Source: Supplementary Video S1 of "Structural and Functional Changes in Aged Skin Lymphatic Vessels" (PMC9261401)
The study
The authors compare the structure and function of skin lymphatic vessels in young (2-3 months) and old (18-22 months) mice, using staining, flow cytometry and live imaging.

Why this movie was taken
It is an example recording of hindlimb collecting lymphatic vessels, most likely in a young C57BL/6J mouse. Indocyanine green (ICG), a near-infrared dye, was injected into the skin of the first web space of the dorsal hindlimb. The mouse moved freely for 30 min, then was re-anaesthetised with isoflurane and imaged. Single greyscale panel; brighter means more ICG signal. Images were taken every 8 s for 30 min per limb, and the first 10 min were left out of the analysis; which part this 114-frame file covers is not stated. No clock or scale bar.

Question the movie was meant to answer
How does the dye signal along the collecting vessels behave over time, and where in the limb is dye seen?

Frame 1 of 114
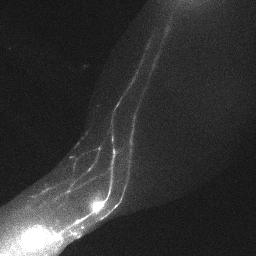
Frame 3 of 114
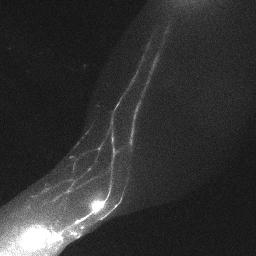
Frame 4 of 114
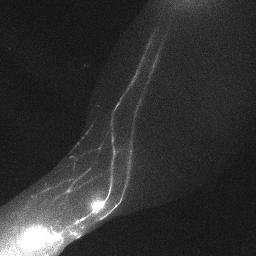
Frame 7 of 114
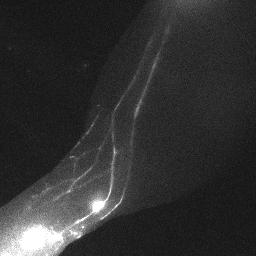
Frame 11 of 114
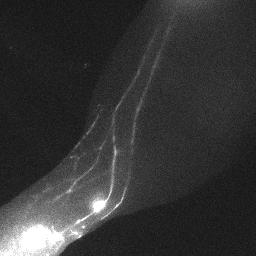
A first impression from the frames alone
A non-pulsing lymphatic fills and clears once beside pulsing collectors. Seen: the outer branch is faint at frame 1, gains dye along its length to about frames 26-36, then fades evenly until nearly gone at frame 114, with no emptying step. The collectors and tributary a few vessel widths away fluctuate in most samples. Established: pre-collectors can lack spontaneous contraction. Inference: one slow bolus, perhaps mobilised by the free movement before imaging, passes through a vessel with little or no active pumping. The clearing needs its own explanation, because the depot stays saturated: inflow may have closed or been diverted.

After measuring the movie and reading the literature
One leg lymph vessel drains without visible pulsing
In one young mouse's leg, a single small lymph vessel filled with dye from the foot side towards the knee and slowly cleared with no detectable beats, while the three brightest neighbouring vessels pulsed strongly.

This rests on one branch in one limb of one young mouse, and the wall itself was not imaged; absent muscle and silent muscle cannot be told apart here.

Collecting lymphatics move lymph by squeezing it onward in pulses. The movie was made to show that. A thin branch on the limb margin behaves differently. Its dye signal rises smoothly from about 11 to 32 units over some 30 frames and falls smoothly to about 8. Its frame-to-frame variation lies within that of vessel-free skin beside it, while all three bright neighbours (two collectors and a tributary) vary several times more. Adding pulses of only a tenth of the collector's strength to the branch's trace would have been detected. Three thinner vessels were too dim to judge.

The first reader's main observation therefore stands, with two changes. The branch neither fills nor fades evenly: at frame 1 its lower half already held dye, a front then climbed the upper half, and clearance followed in the same direction, about 15 frames later near the top. This is slow transport from foot towards knee. And it may not be a dead end: a faint link joins its top to the main collector and is brighter while the branch is full. Fixed beads would suit valves, but that is inference.

Against this reading, the branch's signal correlates moderately with slow vertical drift of the limb (r -0.58). The drift is under a pixel, and a tilt would not easily produce a curve that travels along the branch, or leave the collector unaffected. The skin beside the branch does not gain dye. Two spots near the branch's ends do gain dye, but storage there is not shown.

The likeliest explanation is a pre-collector, or a small collector that was quiet, passing a finite load of dye. What loaded it is unknown. Movement before imaging is untested, and re-positioning fits equally well.

In the aged mouse no vessel of six fills and clears. One dim vessel there is also at noise level, so lack of pulsing alone is not special to this branch.

The paper measures only the dominant collector and does not mention the branch. Skin pre-collectors are already described as valved without muscle, and parallel rat-tail vessels fill at different rates, though both pulse. What is left as new is a live recording of directional, pulse-free filling and clearing beside pulsing vessels. Fast imaging of the wall, then muscle staining of the same branch, would settle its nature.

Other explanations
1. Collector temporarily quiet (isoflurane, low filling pressure): gives the same signal; not separable here. About 25-30%.
2. Slow limb tilt or drift: for, r -0.58 with vertical drift. Against, drift spans only about 0.6 px after registration, is mostly one-way while the branch rises then falls, the curve shifts progressively along the branch, and collector 1 goes 23.1 to 28.5 between frames 26-36 and the last ten. About 5%.
3. Bleaching, focus or exposure: neighbours do not share the curve, end spots sharpen; frame 11 alone is bright across the whole field including empty background. Below 5%.
4. Hidden pulses: undersampling scrambles timing but not variance unless locked to 8 s; pulses below about 5-10% of collector strength remain possible. About 10%.
5. Leak into skin: flanks at +4 to +12 px do not rise from frames 11-15 to the peak beyond about 0.3 units and then fall; +3 px rises by about 2 units, compatible with blur. Unlikely.
6. Trapping at the end spots: spot growth correlates with branch signal (0.86 and 0.79 at lag 0), but smooth curves correlate easily, the lower spot is near clipping, and its link to the branch was not shown (gap signal -0.4 to 4.1). Not shown.
7. Blood vessel: against, slow directed front and beads. Unlikely.

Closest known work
Nearest opened: PMC3744037 (passages), rat tail ICG. Same: parallel vessels differ; the non-dominant one 'usually produced a more gradual rise', with a 2-5 min arrival transient. Differs: both vessels carry packets. Left as new: a branch with no detectable packets that fills and clears directionally beside pulsing vessels.
PMC12648505 (passages): mouse skin pre-collectors have valves, only collectors carry smooth muscle, and that cover is sparse. Same: structural basis that predicts non-pulsing branches. Differs: no flow imaging.
PMC5935665 (passages): mouse hindlimb ICG anatomy; no side-branch kinetics in passages read.
PMC4149501 (passages): collateral routes after node removal, injury.
PMC13017491 (passages): human lower limb, contractile routes.
PMC6603047 (passages): pre-collecting lymphatics entered by larvae; no pulsing data in passages read.
Not opened, abstract openings only: PMC4785392, PMC4531072.

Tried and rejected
Bleaching, drift, focus and exposure checked; not the main cause, though a correlation with vertical drift remains (-0.58). End-spot mass balance: correlation with cumulative branch signal 0.97-0.98, but time alone gives 0.91-0.92, so not relied on. Collector pulse speed by cross-correlation failed (no clear lag); no speed comparison is claimed. Late apparent widening and about 1 px sideways shift of the branch also occur at frame 1 when it is dim and are treated as edge-background bias, an inference. Some null paths crossing other structures reach SD 2.3-2.55 in 5-px bins, higher than the branch. High-passed mid-branch residual of 8.9% in a check is larger than the 4-5% frame-to-frame value because it includes slow structure. No scale bar, so no distances in mm.

